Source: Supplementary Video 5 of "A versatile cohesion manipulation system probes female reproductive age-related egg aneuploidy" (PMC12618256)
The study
The authors engineered mice in which the meiotic cohesin subunit REC8 carries a C-terminal FKBP12(F36V)-mClover3 tag, so that it can be imaged and targeted for degradation in live oocytes and eggs with the small molecule dTAG-13. They use this to study chromosome cohesion in relation to maternal ageing.

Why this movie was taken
It is the solvent (DMSO) control for the dTAG-13 experiment. It shows a live metaphase II-arrested egg, matured in vitro from an oocyte of a young REC8-FKBP12(F36V)-mClover3 female. The single grey channel is H2B-mScarlet, which labels the chromatids; REC8 and the spindle are not shown. Single panel, confocal time-lapse; z stacks were about 40 µm deep with sections 1.5 µm apart (how they are displayed here is not stated). The printed clock runs from 0 to 200 min over 41 frames, about 5 min per frame (the methods state 6 min); 0 is the start of imaging. Scale bar 10 µm.

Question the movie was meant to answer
How are the chromatids arranged in a DMSO-treated egg, and does their arrangement or position change over the imaging period?

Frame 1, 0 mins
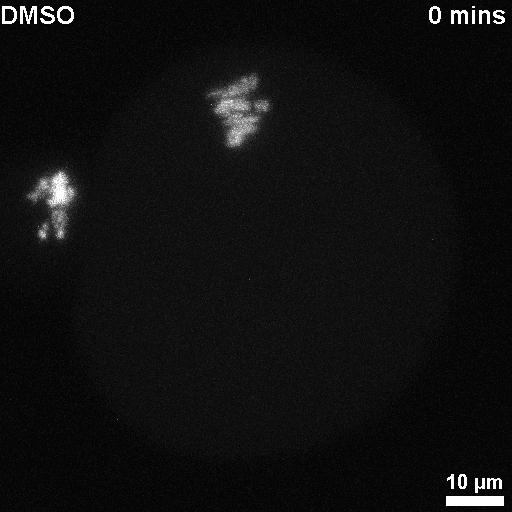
This egg is held at metaphase II, normally by Emi2 (cytostatic factor), which blocks APC/C and so keeps separase inactive until fertilisation. A normal mouse egg carries 20 chromosomes, each a pair of sister chromatids. Separase cleaved the arm cohesin at meiosis I, so only REC8 cohesin at the pericentromere, protected there by SGO2–PP2A, still joins the sisters. That linkage resists the pull of opposite spindle poles, and the resulting tension keeps pairs aligned. dTAG-13 would recruit an E3 ligase to the tagged REC8 and destroy it; DMSO alone should leave it intact, so this egg tests whether the arrangement holds through handling and imaging.

At the start, H2B-mScarlet shows the egg's chromosomes gathered in one group just inside the cortex, roughly 13 µm long, with no sign of two separating sets. The group runs inward from the cortex and its rod-like elements lie mostly across it, which suggests a metaphase plate on a spindle parallel to the surface. It is somewhat loose, and one small element sits slightly to one side; whether it is a chromosome end or a misaligned chromosome is unclear. The brighter, irregular cluster outside the egg's faint outline is probably the first polar body's chromosomes, discarded at meiosis I.

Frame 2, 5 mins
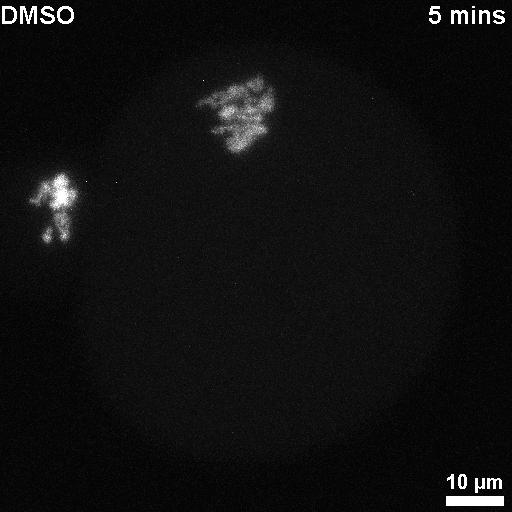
The egg still holds its chromosomes as one group at the same cortical site, as expected if metaphase II arrest and pericentromeric cohesion are intact. The group now looks broader across its rods, about 13 µm against 11 µm, and extra rod-like elements fill its side, but no gap divides it into two sets as anaphase would. Pole-directed forces may be moving some pairs a little, or the spindle may have tilted to show the plate more obliquely. A change in the optical sections displayed would look similar, so one interval is not evidence of sister separation.

The element that sat apart at 0 min now lies among other chromatin along that side, which leaves little support for a stably misaligned chromosome. The probable polar body chromosomes keep their arrangement and shift by less than 1 µm, much as the plate's inner end does, so slight drift of the whole egg explains part of the movement.

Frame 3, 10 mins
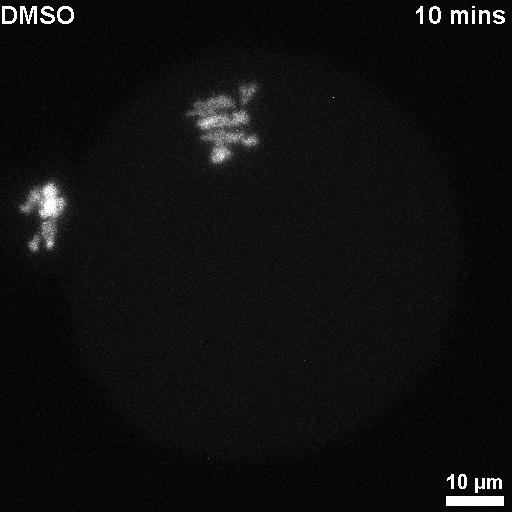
The egg remains in metaphase II arrest, and nothing here suggests that its sister chromatids have begun to part. The chromatin now resolves into three or so nearly parallel rod-like rows, with a bright element at the inner end. The dark gaps run along the rods, from one side of the plate to the other, so they probably lie between neighbouring chromosomes. Anaphase would instead open a gap across the rods, along the length of the plate. Such parallel alignment fits pairs held under tension on a bipolar spindle, with pericentromeric cohesion resisting it.

The small element nearest the cortex now stands clear of the rods but has hardly moved relative to them, so it has not clearly left the plate. Far fewer elements show than 20 chromosomes would give, so many must overlap or lie out of view; a slight spindle tilt probably explains both the gaps and the earlier broadening. The chromosomes move about 3.5 µm and the probable polar body about 2.5 µm in the same direction, while the egg's outline stays put to within about 0.3 µm. That is not drift of the whole egg. A small roll of the egg in place, carrying the polar body, would fit, with the spindle moving slightly farther.

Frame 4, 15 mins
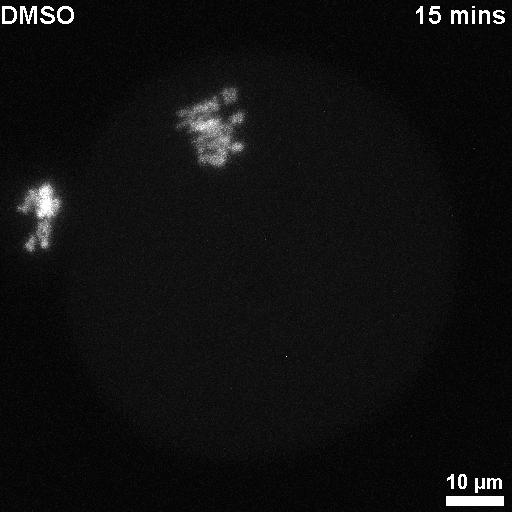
The egg remains in metaphase II arrest: its chromosomes stay in one group about 14 µm long beside the cortex, and no lengthwise gap divides them into two sets. The dark gaps between the inner rows have largely filled with chromatin, so those spaces were not lasting divisions. This supports the reading that they lay between neighbouring chromosomes and depended on spindle tilt or the section displayed.

Three small elements now line the side facing away from the probable polar body. The middle one was the end of a row at 10 min and now has a dim gap beside it, mainly because the rest of the group shifted while it barely moved. It may be a chromosome end joined out of view, or a pair or single chromatid slightly off the plate. No matching set lies opposite, as coordinated sister separation would require.

The group moved roughly 2 µm toward the polar body side, while the polar body and the egg's outline moved less than 1 µm. The plate is therefore moving relative to both, so the spindle has probably tilted or shifted slightly.

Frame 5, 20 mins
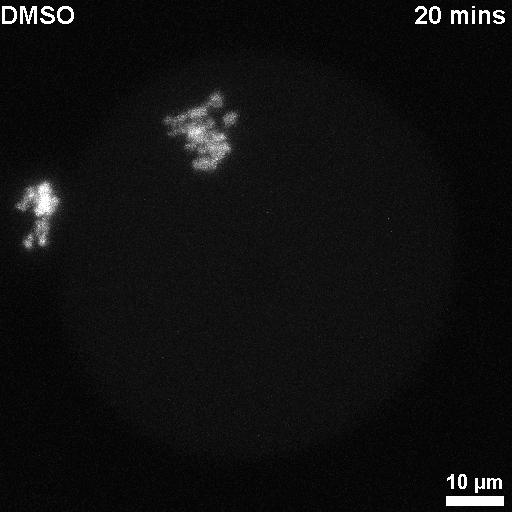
The egg keeps its metaphase II arrest: the chromosomes remain one group about 14 µm long beside the cortex, with no gap along the plate and no opposing sets. Of the three small elements beside the plate, the one nearest the cortex now almost meets the end of a rod, and the innermost has merged with the main chromatin. Both were therefore probably chromosome ends or plate chromosomes, not lost pairs. The middle one still stands apart across a dim gap. It could be a pair slightly off the plate or joined out of view, and a lone element is not evidence of cohesion failure.

The group moved roughly 2 µm toward the polar body side again, while the probable polar body shifted only about 0.5 µm. A second step in the same direction suggests real displacement along the cortex, either spindle drift or slight egg rotation beneath a stationary polar body. With the spindle unlabelled and no internal landmark, these cannot be separated.

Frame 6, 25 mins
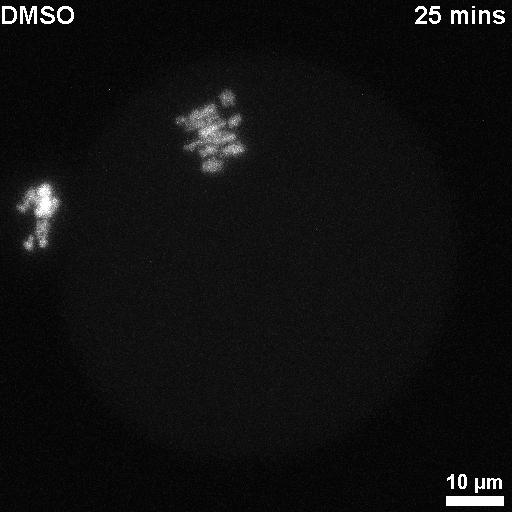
The egg remains in metaphase II arrest: its chromosomes keep one plate, still about 14 µm long, with no opposing sets. Parallel rods lying across the plate are again distinct, much as at 10 min, so this alignment recurs and probably reflects pairs held under bipolar tension by intact pericentromeric cohesion. A short gap now splits the innermost rods, but it does not run the length of the plate as anaphase would require.

The elements at the cortical and inner ends now stand clear of the rods but travel with the group, so they are probably chromosomes at the plate's rim seen at a new tilt or section. The middle outlying element sits closer to the rods, which weakens the case for a lost pair.

The group moved back roughly 1.5 µm, away from the nearly stationary polar body. That undoes less than half of the 4 µm or so gained over the first 20 min, so the plate still sits about 2.5 µm nearer the polar body than at the start. A net shift along the cortex with spindle rocking on top, or slight egg rotation, fits both steps.

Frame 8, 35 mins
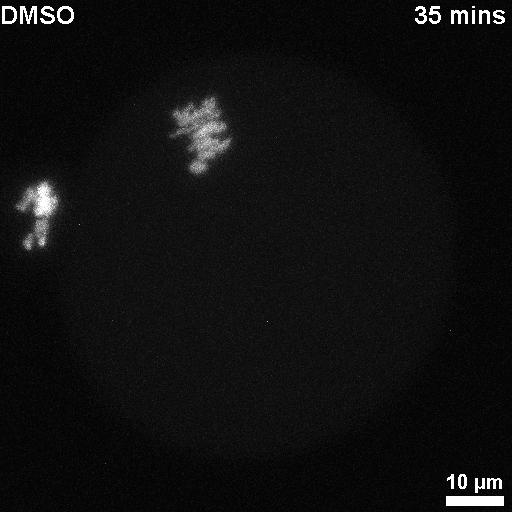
The egg still keeps its metaphase II arrest after 35 min in DMSO, and its plate now looks more coherent, not more scattered. The elements that stood clear beside the plate and at its cortical end no longer appear as separate bodies; the cortical one probably became the tip now continuous with the rods. They were probably rim chromosomes or chromosome ends seen at another tilt; none has been lost from the plate. The innermost element also now touches the main chromatin. The plate remains about 13–14 µm long, with no lengthwise gap.

A thin process now projects toward the polar body side, with shorter ones opposite. These are probably chromosome arms, which can splay because arm cohesin was removed at meiosis I, so they do not signal sister separation.

The group shifted almost 2 µm back toward the nearly stationary polar body, in two similar steps. This second reversal fits spindle rocking or slight egg rotation, about a position that is now nearer the polar body than at the start.

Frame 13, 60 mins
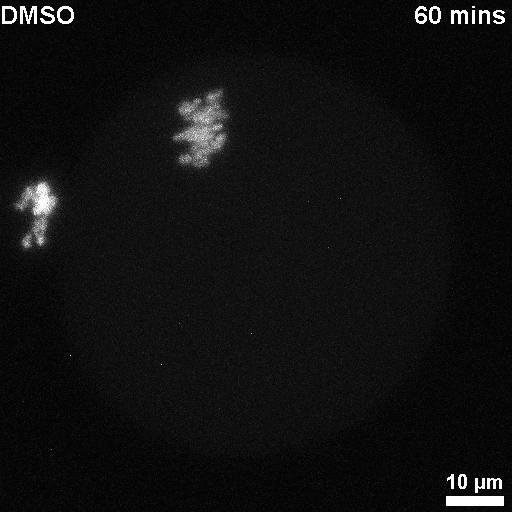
The egg has now held metaphase II arrest for an hour in DMSO: its chromosomes stay in one plate, still about 14 µm long, with no lengthwise gap and no opposing sets. Preserved alignment is what intact pericentromeric cohesion under bipolar tension should give, although REC8 itself is not shown.

The bright element that capped the inner end has been replaced by a broader row lying across the plate. It was therefore probably one end of a chromosome or a small overlap of several, not a lone pair. The rods also lie at a slightly different angle, which suggests a small turn or tilt of the spindle. Processes along both sides appear and vanish within a frame or two, as expected of arms passing through view. No piece stands clear of the plate between 40 and 60 min, so nothing suggests a stray chromatid, although in mouse eggs whose cohesion was partly removed such chromatids often travel back to the plate (PMC9858517).

The plate kept shifting to and fro by roughly 1–1.5 µm while the probable polar body barely moved, and ended within about 0.5 µm of its 35 min position. That is rocking without net travel.

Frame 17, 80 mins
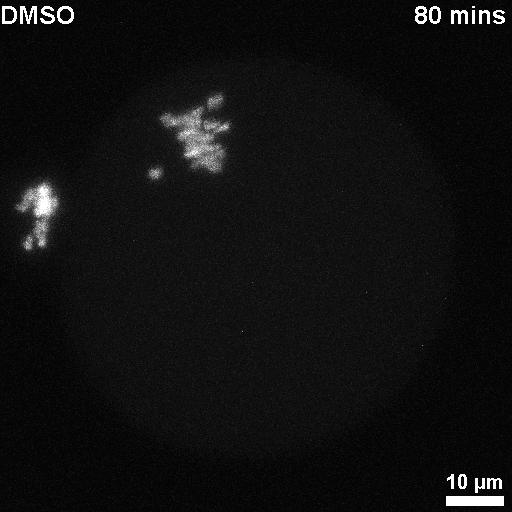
The egg as a whole remains in metaphase II arrest, but one small piece of chromatin has probably left the plate. At 65 min it lies about 2 µm from the inner end, on the polar body side, near where a row ended at 60 min. It persists in every frame after that, and the gap widens to roughly 4 µm as it moves outward and the inner end shifts slightly the other way. This steady movement roughly along the presumed spindle axis suggests transport toward one pole, although a stray chromatid can still return.

Its bright core, about 2.3 by 1.5 µm, matches the stray chromatids in the companion dTAG-13 egg, so a single chromatid freed by local loss of cohesion is at least as likely as a whole pair attached to one pole. Size alone cannot decide, and no matching element travels the opposite way. Spontaneous loss, handling or imaging stress could each contribute in DMSO. The polar body's chromatin keeps its shape throughout, so a change of focus is an unlikely cause.

The remaining chromosomes form one tilted, more ragged plate without opposing sets, arguing against anaphase. The cortical element was continuous with it at 75 min, so its present gap is weaker evidence of detachment.

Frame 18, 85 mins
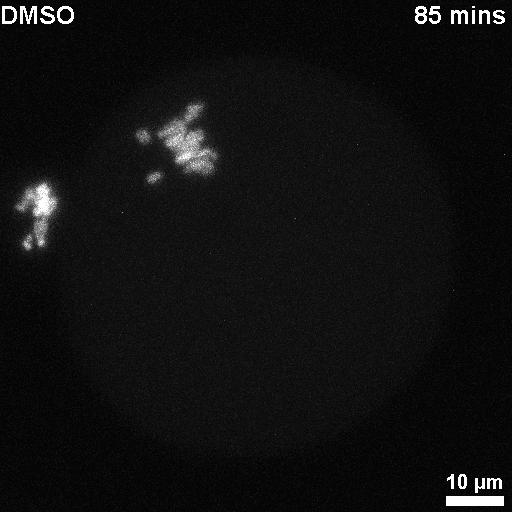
The egg remains in metaphase II arrest, but a second small piece of chromatin may now be leaving the plate. At 80 min it was the tip of a process on the polar body side of the plate's cortical half; it now lies about 1–1.5 µm from the nearest row, having outrun its neighbours by roughly 1–2 µm. It is about the size of the first piece. A chromatid or pair pulled toward one pole would look like this, but so would a chromosome end joined out of view. One frame cannot decide, and no matching piece faces it across the plate.

The first piece stays separate, but its gap narrows to about 3 µm because the plate moved toward it while it barely moved. Its poleward transport, suggested at 80 min, has therefore not continued over this interval.

The plate as a whole stepped about 2.5 µm toward the polar body, its cortical half by 3–4 µm and its inner end by about 2 µm, while the polar body and the egg's outline stayed still. The spindle therefore probably turned as well as shifted. The cortical element touches the rods again, which confirms that its earlier gap was not lasting detachment.

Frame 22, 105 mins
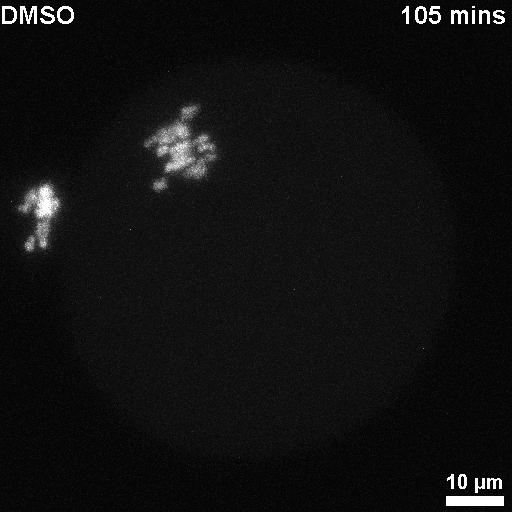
The egg is still in metaphase II arrest, and the chromatin that seemed to be leaving the plate has mostly come back. The second outlying piece rejoined a row through a thin bridge by 95 min, so it was either a chromosome end or a chromatid or pair that strayed briefly. The first piece does not close in steadily: its gap falls from about 3 µm to less than 1 µm at 90 min, reopens to roughly 1.5 µm at 95 min, and is again under 1 µm by 105 min. It therefore hovers beside the innermost row, and both it and that row move during these changes.

Meanwhile, chromatin facing away from the polar body projected outward at 95 min, stood about 1.5 µm clear at 100 min, and now lies close to the rods again across a dim gap. That body is about half as large again as the first piece, so it may be a pair or two neighbouring chromatids. Such excursions could be bi-oriented pairs rocking under uneven microtubule pull, spindle tilt, or single chromatids being recaptured, as happens in mouse eggs with partly reduced cohesion (PMC9858517).

The plate is more ragged, with bead-like elements, but the pieces on its two sides do not keep separating, so this is not anaphase. It has moved only about 1 µm nearer the polar body since 85 min.

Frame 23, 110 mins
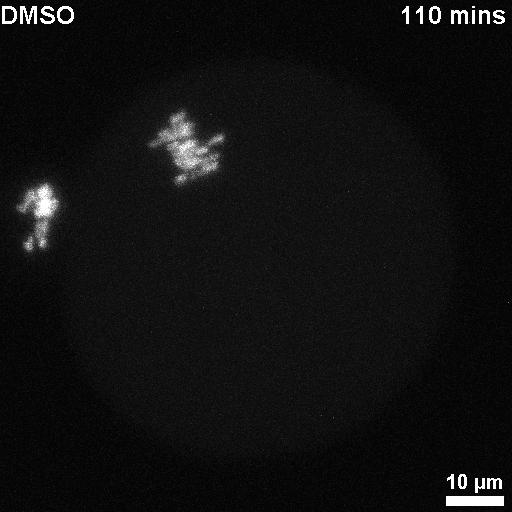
The egg remains in metaphase II arrest, and its plate has become more compact and orderly, with chromatin again resolving into oblique rods lying across it. The long-separate piece at the inner end now appears roughly 3.5 µm farther from the polar body, joined by dim chromatin to an inner row. If it is the same piece, it may be a pair or single chromatid carried back to the plate, or a chromosome end whose connection had been hidden. Permanent poleward loss is now unlikely, though one frame cannot show that it is properly aligned, and rejoining does not show that its sister is still attached.

The cortical element also meets the rods after shifting about 2 µm toward the polar body side. These opposite movements at the two ends, with the polar body nearly still, suggest that the spindle turned or tilted.

On the side facing away from the polar body, the dim gap has largely closed, leaving a projecting rod. The remaining dark gap runs along the rods, so it probably separates neighbouring chromosomes, not sisters.

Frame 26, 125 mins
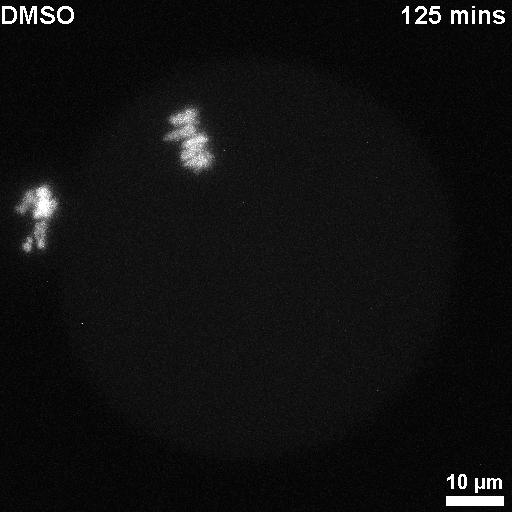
The egg remains in metaphase II arrest, and its visible chromosomes have become a narrower, tidier plate than at any time in the past 40 min. By 115 min the long rod facing away from the polar body is gone and the inner piece is continuous with the innermost row. The thin process on the polar body side lasts through 120 min, then becomes a shorter, thicker rod. The group's breadth falls from about 13 to 8–9 µm, leaving a short stack of nearly parallel rods lying across the plate.

This fits chromosomes re-centring on a bipolar spindle, and it strengthens the case against permanent poleward loss of the inner piece. Whether every pair is still joined cannot be told from alignment. The spindle may instead have turned so that the plate is seen edge-on; with far fewer than 20 bodies resolved, an outlying chromosome could be hidden. The narrow gaps near the cortical end run along the rods, so neighbouring chromosomes, not sisters, probably border them.

The plate has also moved about 1.5 µm toward the cortex since 110 min, while the polar body and the egg's outline stayed still.

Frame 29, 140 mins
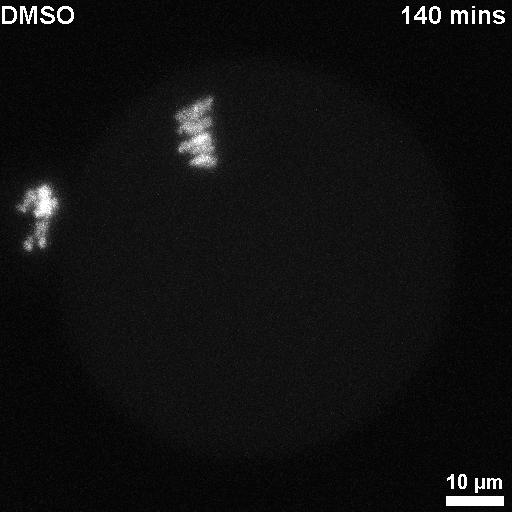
The egg remains in metaphase II arrest, and the tidier plate seen at 125 min has lasted and become better aligned. Its cortical rows were then offset toward the polar body relative to the inner ones. By 140 min, four nearly parallel rows, each probably one or more chromosomes, form one stack about 12–13 µm long and 7 µm broad. Small projections facing away from the polar body at 130 min largely withdraw within one frame, so they were probably passing arms. Persistence over 15 min favours chromosomes centred under balanced pull. It does not by itself prove cohesion, because in the companion dTAG-13 egg the main group also forms neat rows while single pieces drift far away.

The plate's angle wavers until 135 min; then its cortical end swings about 2 µm away from the nearly still polar body while the inner end barely moves. This probably reflects the spindle turning as a unit. With this step the plate has moved back about 4 µm since 105 min, away from the polar body and toward the cortex, so its approach to the polar body between 80 and 105 min was reversible. The gaps still run along the rods, between neighbouring rows, not along the plate as anaphase would require.

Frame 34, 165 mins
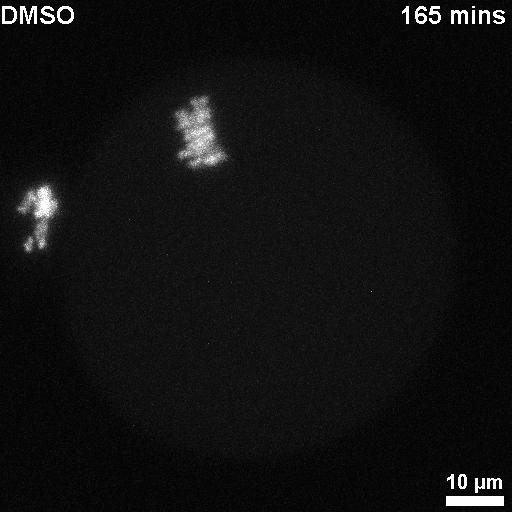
The egg remains in metaphase II arrest, but its plate loosened at the inner end and then mostly closed up again. The four neat rows last only until 145 min, so the ordered state at 140 min was not a settled one. At 150 min a small piece begins to stand out on the polar body side, at the inner rim where the earlier stray piece lay; at 155 min a longer rod also projects from the opposite side. These might suggest sisters parting, but they differ in size and do not keep separating. The rod draws in by 160 min, while the small piece sits about 1 µm clear and a second process projects toward the polar body from the cortical half; by 165 min chromatin on that side is again continuous with an inner row.

This reversal shows that nothing was lasting. It fits chromosomes rocking under uneven pull or arms turning through view, but brief straying and recapture of a chromatid would look the same. The group also shifts about 1 µm toward the nearly still polar body and back, within its earlier rocking. The rows are now less distinct and the inner end slightly broader, but no gap runs along the plate.

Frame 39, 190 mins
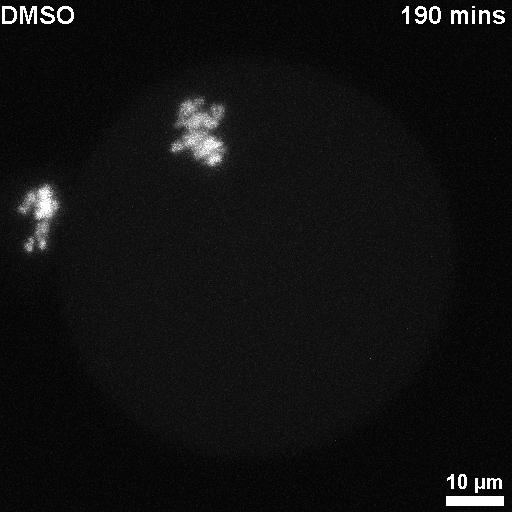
The egg remains in metaphase II arrest, but its plate tightens and then loosens again. A small piece at the inner end, on the polar body side, is parted by a narrow gap at 170 min and touches an inner row by 175 min, when the plate is narrowest, at about 7.5 µm. From 180 min processes reappear, and by 185 min they project from both sides. This second cycle at the same rim is not progressive loss of cohesion; chromosomes rocking on a bipolar spindle, or arms and spindle turning through view, would explain it, and one poorly held chromosome could contribute.

By 190 min the group is about 12–13 µm long and 10–11 µm broad, with a waist separating its cortical and inner halves. That indentation runs across the plate, probably between neighbouring chromosomes. A notch at the cortical end does run along the plate, as separating sisters would require, but chromatin still joins its two sides, so splayed arms or adjacent chromosomes are likelier. The plate stays at its cortical site near the still polar body, without opposing sets.

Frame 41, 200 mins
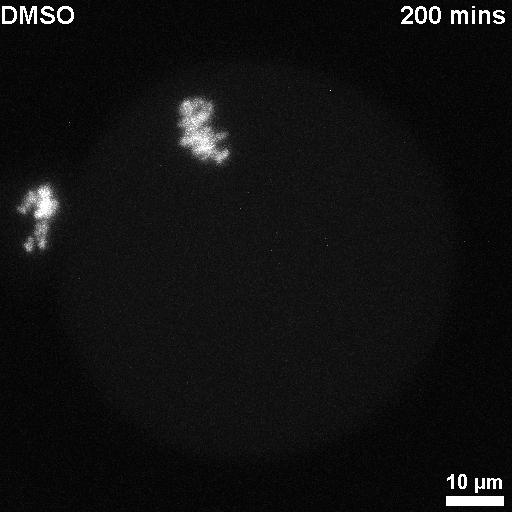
The egg ends the recording still in metaphase II arrest, having kept its chromosomes in one plate beside the cortex for 200 min in DMSO. The notch at the cortical end fills with chromatin by 195 min, and that half then narrows from about 8 to 6 µm, so the notch was probably splayed arms or neighbouring chromosomes, not separating sisters. The process on the polar body side becomes a small piece just clear of the plate, by less than 1 µm, at 195 min, but no separate piece remains there at 200 min. It either rejoined the rows or turned out of view. Two short rods now project from the inner half on the opposite side, while the plate leans more obliquely, as a rocking or turning spindle could produce.

Chromosomes thus make repeated short excursions without lasting, coordinated separation. That fits pericentromeric cohesion holding most or all pairs against spindle pull. REC8 is not shown, however, and chromatids can rejoin the plate after parting, so loss of cohesion in one or a few pairs cannot be excluded.

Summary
A metaphase II egg waits for fertilisation with APC/C, and therefore separase, held inactive. REC8 cohesin at the pericentromeres holds sister chromatids together against opposing spindle pull, keeping chromosomes aligned. In this DMSO-treated egg, H2B-mScarlet shows one group of chromosomes beside the cortex from 0 to 200 min, without anaphase. The group moved roughly 4 µm relative to the probable polar body in the first 20 min, approached it by almost another 4 µm between 80 and 105 min, and had reversed that second shift by 140 min. From 65 min one small piece stood apart, about 4 µm clear at 80 min; it nearly touched the plate at 90 min, hovered beside it, and had probably rejoined by 110 min. A second piece left and returned between 85 and 95 min. The plate then tightened into parallel rows (125–145 min), and loosened and tightened again until the end. Chromosomes rocking under uneven microtubule pull would explain this, as would a chromatid straying and being recaptured; spindle turning probably contributed. The polar body's chromatin kept its shape, which makes changing focus an unlikely cause. The spindle and REC8 were not shown.

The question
The chromatids are arranged as one somewhat ragged metaphase plate just inside the cortex, about 12–14 µm long, and this basic arrangement persists from 0 to 200 min. Its details change: individual pieces leave and probably return (65–110 min; clearest at 80 min), the plate tightens (125–145 min), and it ends tilted, with short projecting rods. Its position shifts a few micrometres along the cortex early, and again, reversibly, between 80 and 140 min. The movie answers clearly that no lasting, coordinated separation is visible. In the companion dTAG-13 egg, by contrast, pieces scatter on both sides and some stay 10 µm or more away for over an hour. It answers only partly whether every pair stayed together: far fewer than 20 chromosomes are resolved, sisters cannot be told apart, and this is one egg. The other DMSO egg examined, the control for the cytochalasin D experiment, showed no detached piece in 300 min, so this control is the looser of the two.

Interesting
1. A piece of chromatin stood clearly apart from 65 to 85 min, then hovered beside the plate until it probably rejoined by 110 min. Its size matches stray chromatids in the dTAG-13 egg, so it could be a chromatid freed from its sister, or a pair whose attachment was being corrected. Returning does not settle this: in mouse eggs with partly degraded Rec8, about 62% of misaligned chromatids were brought back to the spindle equator (PMC9858517). I am sure of the excursion, less sure of the return. Tracking kinetochores and REC8 in full z stacks would show whether two sisters travelled together.

2. The plate travelled along the cortex by about 4 µm toward the polar body and back between 80 and 140 min, while the polar body and the egg's outline stayed still. The spindle may slide or pivot on its cortical anchorage, which actin normally maintains, or the egg may rotate under a stationary polar body. The plate's apparent tilt wavered too, and its lean of about 25° in the last frame is not an established turn. I am confident of the movement, not its cause. Labelling tubulin and cortical actin, then perturbing actin, would separate these.

3. The probable polar body's chromatin stayed compact and almost unchanged in shape while the egg's plate kept rearranging. The polar body may lack a working spindle or be losing viability. I am confident of the contrast, not its cause. Tubulin labelling and a viability dye would test it.

